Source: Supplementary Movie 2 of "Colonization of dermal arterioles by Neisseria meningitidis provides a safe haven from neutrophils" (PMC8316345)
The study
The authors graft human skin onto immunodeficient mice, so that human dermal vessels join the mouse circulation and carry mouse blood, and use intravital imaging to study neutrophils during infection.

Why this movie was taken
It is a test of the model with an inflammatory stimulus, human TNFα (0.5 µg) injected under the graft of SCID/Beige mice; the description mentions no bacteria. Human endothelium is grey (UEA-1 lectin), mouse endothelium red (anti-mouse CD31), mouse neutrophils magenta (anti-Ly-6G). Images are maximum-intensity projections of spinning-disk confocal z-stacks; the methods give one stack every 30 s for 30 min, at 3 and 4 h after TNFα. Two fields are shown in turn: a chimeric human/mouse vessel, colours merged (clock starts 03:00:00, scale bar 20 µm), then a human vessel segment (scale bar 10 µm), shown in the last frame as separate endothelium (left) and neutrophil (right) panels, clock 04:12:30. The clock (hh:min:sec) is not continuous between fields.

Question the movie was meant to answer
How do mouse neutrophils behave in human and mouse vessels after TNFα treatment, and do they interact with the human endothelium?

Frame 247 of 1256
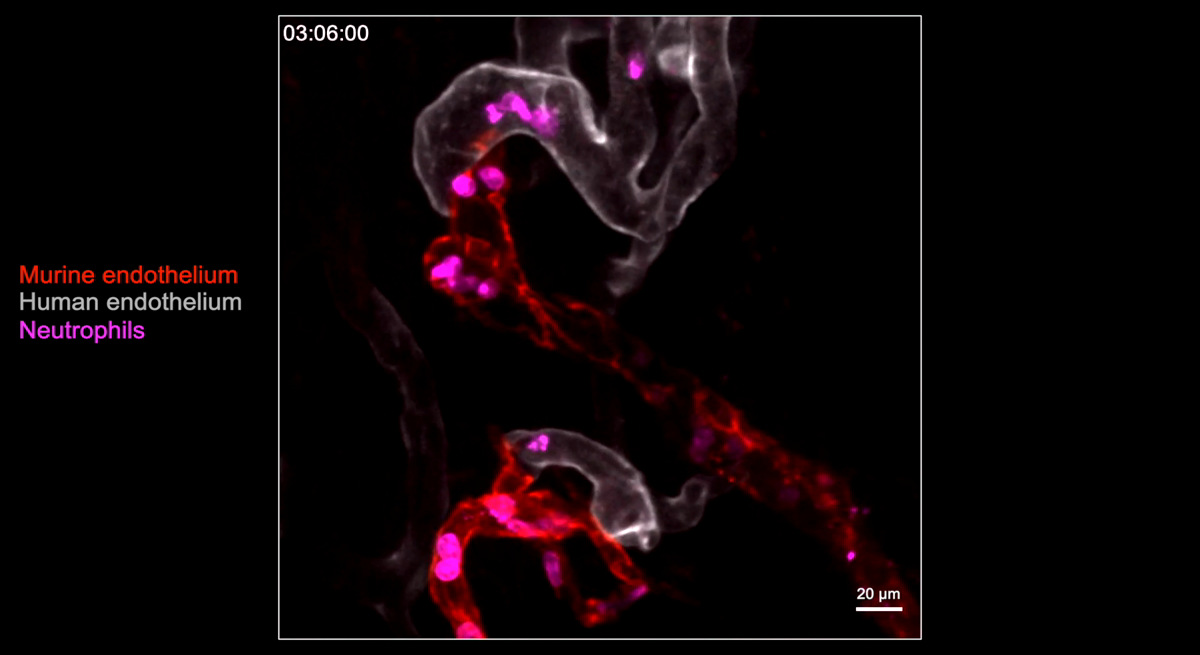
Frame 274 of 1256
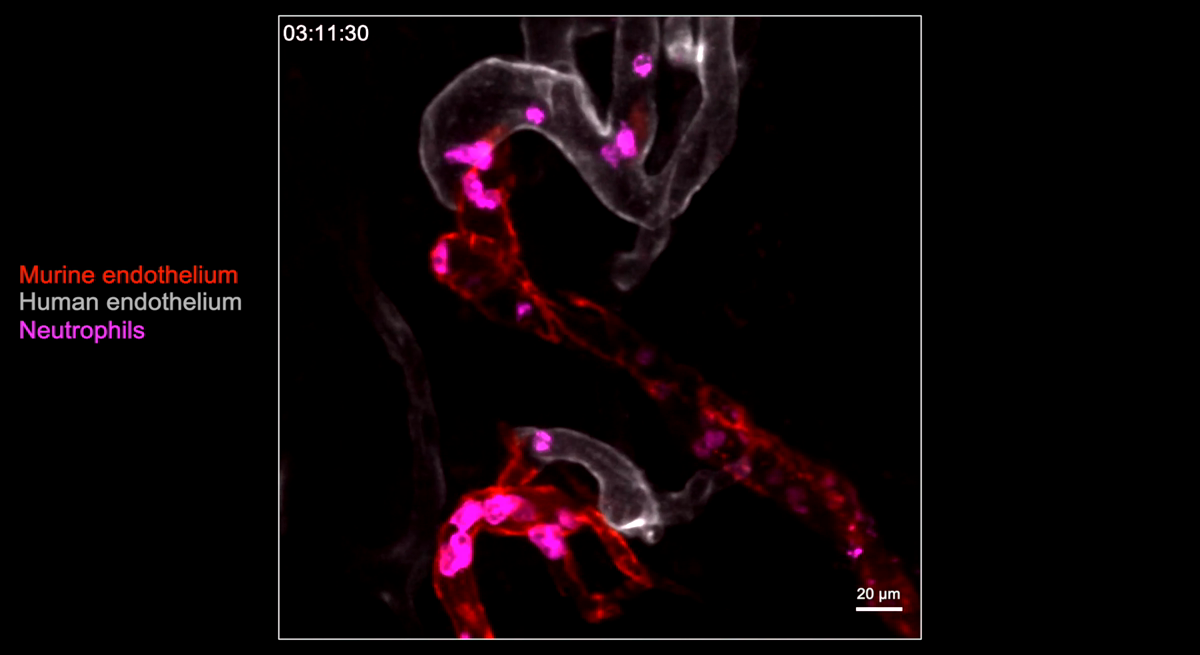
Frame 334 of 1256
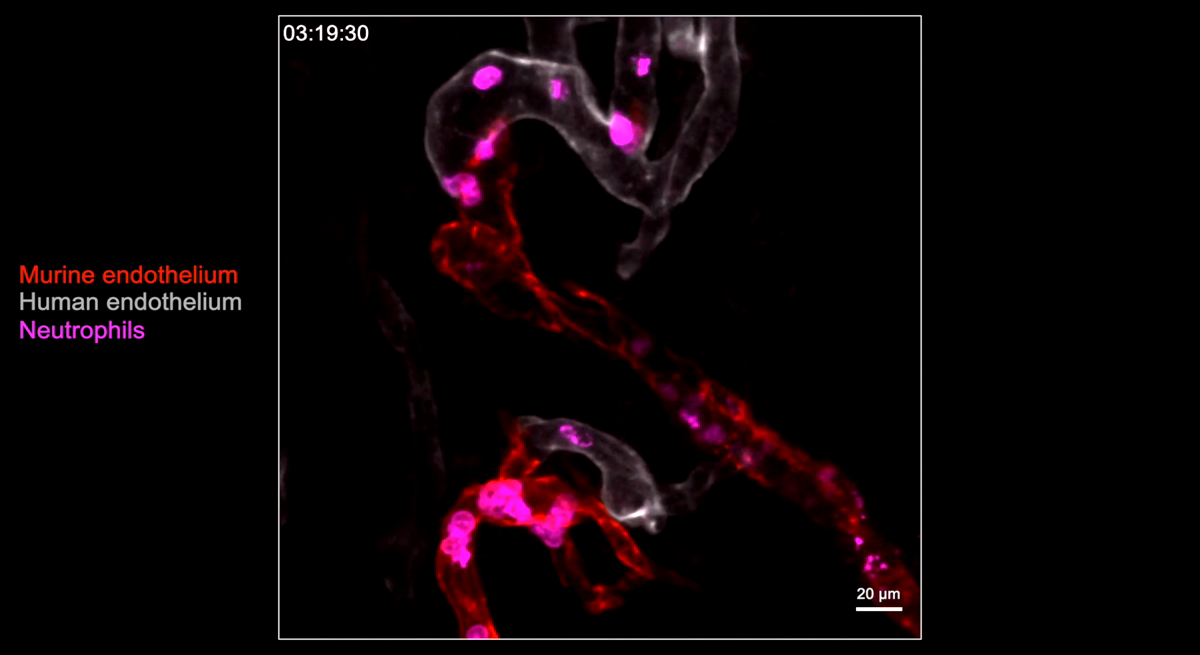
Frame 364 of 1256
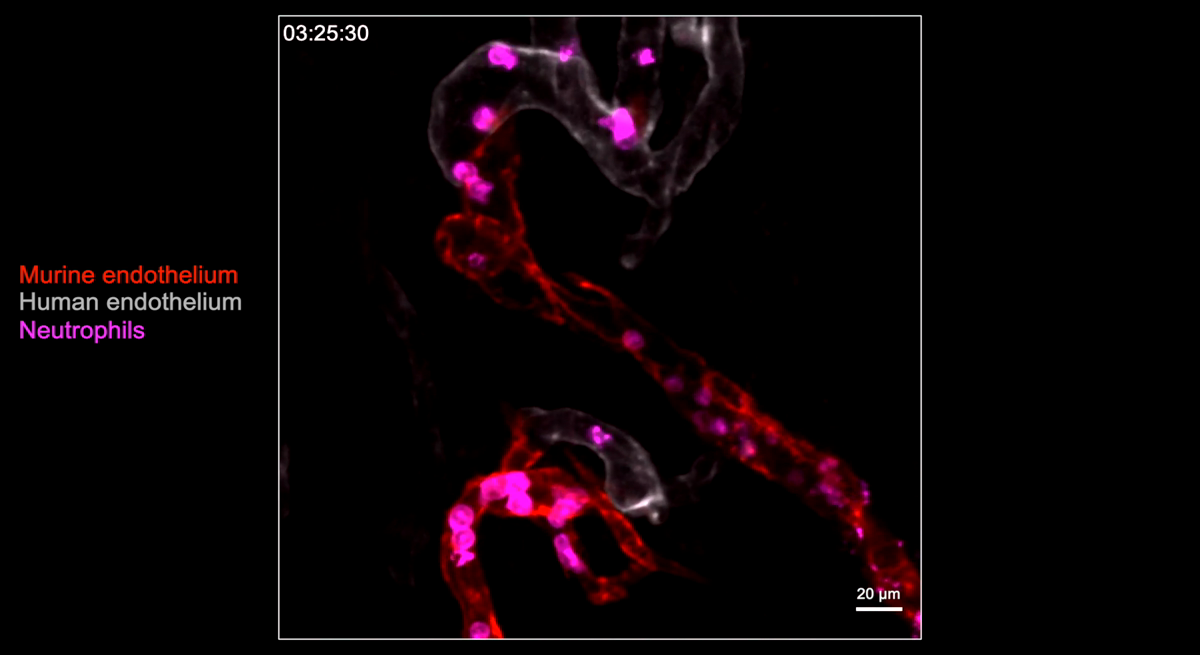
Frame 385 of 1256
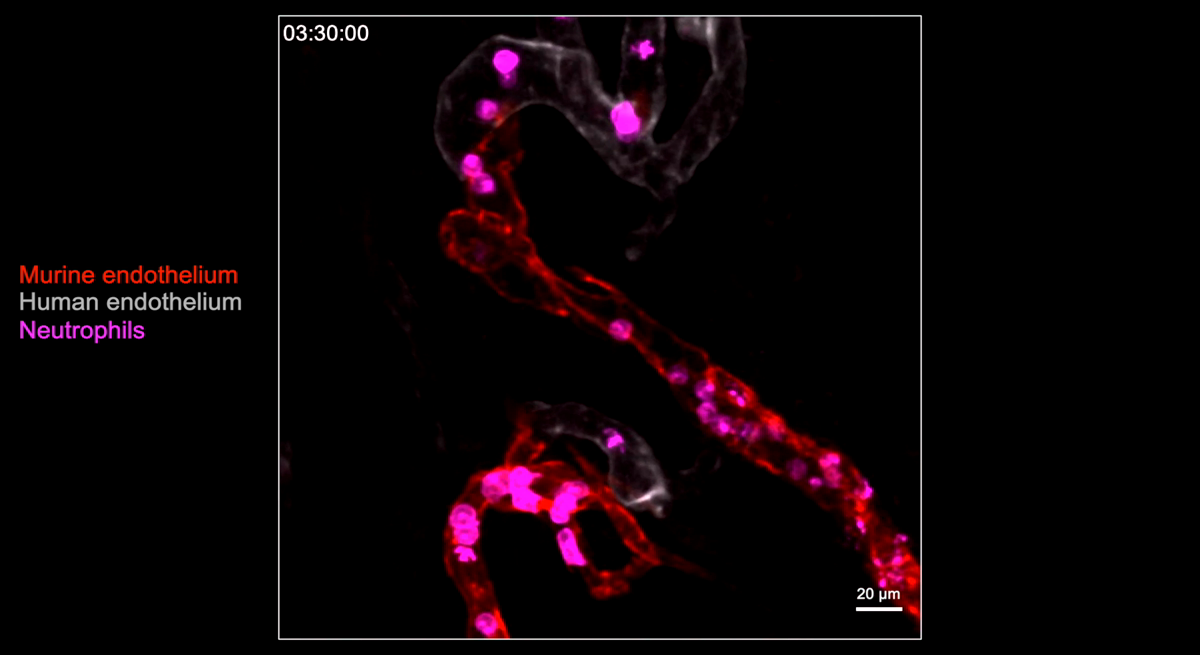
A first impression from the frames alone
Neutrophils crawl across the mouse-human wall boundary, and one probably drops back. Seen: a cell elongates out of the mouse neck, joins the group on the human side by 03:13, and a rounded cell is later well along the human bend. Another cell of the group probably returns to the boundary by about 03:19:30, although identity is uncertain while cells touch. Inference: mouse adhesion receptors hand over from mouse to human ligands without forced detachment, so this junction offers a within-cell comparison of the two walls. Two-way movement also argues against simple carriage by flow.

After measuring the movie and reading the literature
Mouse neutrophils at a mouse-human vessel join
In one vessel that is part mouse and part human, mouse neutrophils gather at the join and one probably moves from it onto human wall, but no cell could be followed all the way across, and return travel and its cause are unproven.

The tests that the mechanism needs could not be run: there are no z-sections, no shorter intervals and no receptor blockade. No neutrophil (0) could be followed securely from mouse-only to human-only wall.

The first field shows a mouse vessel opening into a wide human bend in TNFα-treated skin. The movie repeats it with endothelium and neutrophils apart, so I laid neutrophil outlines on the matching endothelium. Mouse endothelium does not stop at the neck. It continues as a strip along the inner edge of the human bend. The group described as being on the human side at 03:08:30-03:13:30 sits on this strip, which counts against reading it as human-wall contact.

Movement past the boundary is still likely for one cell. At 03:08 one neutrophil spans the border. At 03:15-03:16 a dim cell peels from the group, and within two minutes it is 20 µm from visible mouse endothelium. It then moves along the human wall at about 4 µm per minute. Which member of the group it was is unknown, and its dimness allows another depth. At a second junction, one cell first seen at the mouse-human tip moves 36 µm along human wall in 30 min, but it is never seen on mouse wall. Two mouse-side arrivals climb the neck; neither is seen to pass the boundary. Two cells stay parked at the tip for the last ten minutes.

The return is weaker. There are two candidates and neither is secure. In the main one, another neutrophil climbs from below as the cells touch, so the final pair can be explained without a return. I put a real return at 0.35.

The slow, pausing movement favours crawling over carriage by blood; this rests on speed, since two-way travel is unproven and flow direction unknown. Published work shows that mouse LFA-1 can bind human ICAM-1 on intact cells, and that neutrophils crawl with and against flow in vitro. Neither result tests what happens at this join.

The source paper cites the movie for interaction between mouse neutrophils and human endothelium. In the passages read and Figs 1 and 5 it does not describe crossing; the other figures were not opened. Its other five movies gave no usable junction in sampled frames.

What remains is a small example of expected behaviour: crawling over a continuous mixed-species lumen, with one probable passage onto human wall (about 0.7). The causal reading cannot be judged from this movie.

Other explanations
1. Cells stay on mouse endothelium lining or underlying the bend. Likely for much of the 03:08-03:13 group; for the exiting cell it would need mouse endothelium below detection, as it is 20 µm from thresholded red. About 0.15 as a full account.
2. The exiting cell came by flow or from another depth and only overlapped the group. Not excluded: dim when first seen. Against: it separates progressively over three consecutive sampled frames. About 0.15.
3. The return is an identity swap or rearrangement: at least three cells touch and one climbs from the mouse neck at the same time. About 0.65, against 0.35 for a real return.
4. Passive carriage by flow of the tracked cells: unlikely, because 2-4 µm/min with pauses is far slower than flowing blood (checks and established knowledge). The argument rests on speed; two-way movement is unproven and flow direction unknown.
5. Movement outside the vessels: not excluded by projection; paths stay inside vessel outlines. About 0.1.
These overlap and do not sum to one.

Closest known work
NEAREST OPENED: PMC8316345 (source, in passages): the same movie, cited for mouse neutrophil-human endothelium interaction. What is left as new is only the description of behaviour at the join: 1 straddling cell and 1 probable exit onto human wall.
PMC3554624 (opened, passages): same graft model, human vessels joined to mouse circulation, mouse neutrophils in infected human skin; no live junction crossing in the passages read.
PMC5742583 (opened, passages): human ICAM-1 can bind mouse LFA-1 on intact cells, contrary to an earlier purified-protein report; a possible mechanism, not neutrophil crawling.
PMC10503216 (opened, passages): in vitro, neutrophils crawl with and against flow about equally on inflamed endothelium, so two-way movement would be ordinary; single-species wall.
Not opened, search abstracts only: PMC3414823 (human leukocytes in human skin graft vessels in SCID mice) and PMC4007766 (ICAM-2 in neutrophil luminal interactions).

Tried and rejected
Following one cell through the 03:08:30-03:15 group failed: blobs merge (about 980-1,500 px against 400-600 px for single cells). Calling that group 'human side' was rejected after overlay on neutrophil-free endothelium panels. A speed comparison between walls was abandoned: about 1-2 µm/min for 2 parked neck cells, 7-12 for 2 neck climbers (4 time points each), 2-4 for 3 tracks on human wall, all different cells. A small crawler on the human bend (2.8 µm/min) belongs to cells already there at 03:00, so it is not evidence of crossing. A later cell moves about 11 µm up from the strip between 03:19:30 and 03:25:30 but stays close to red, so it is not counted. Other movies: no usable junction in sampled frames. Clock crops in checks missed the clock; a check replaced them.

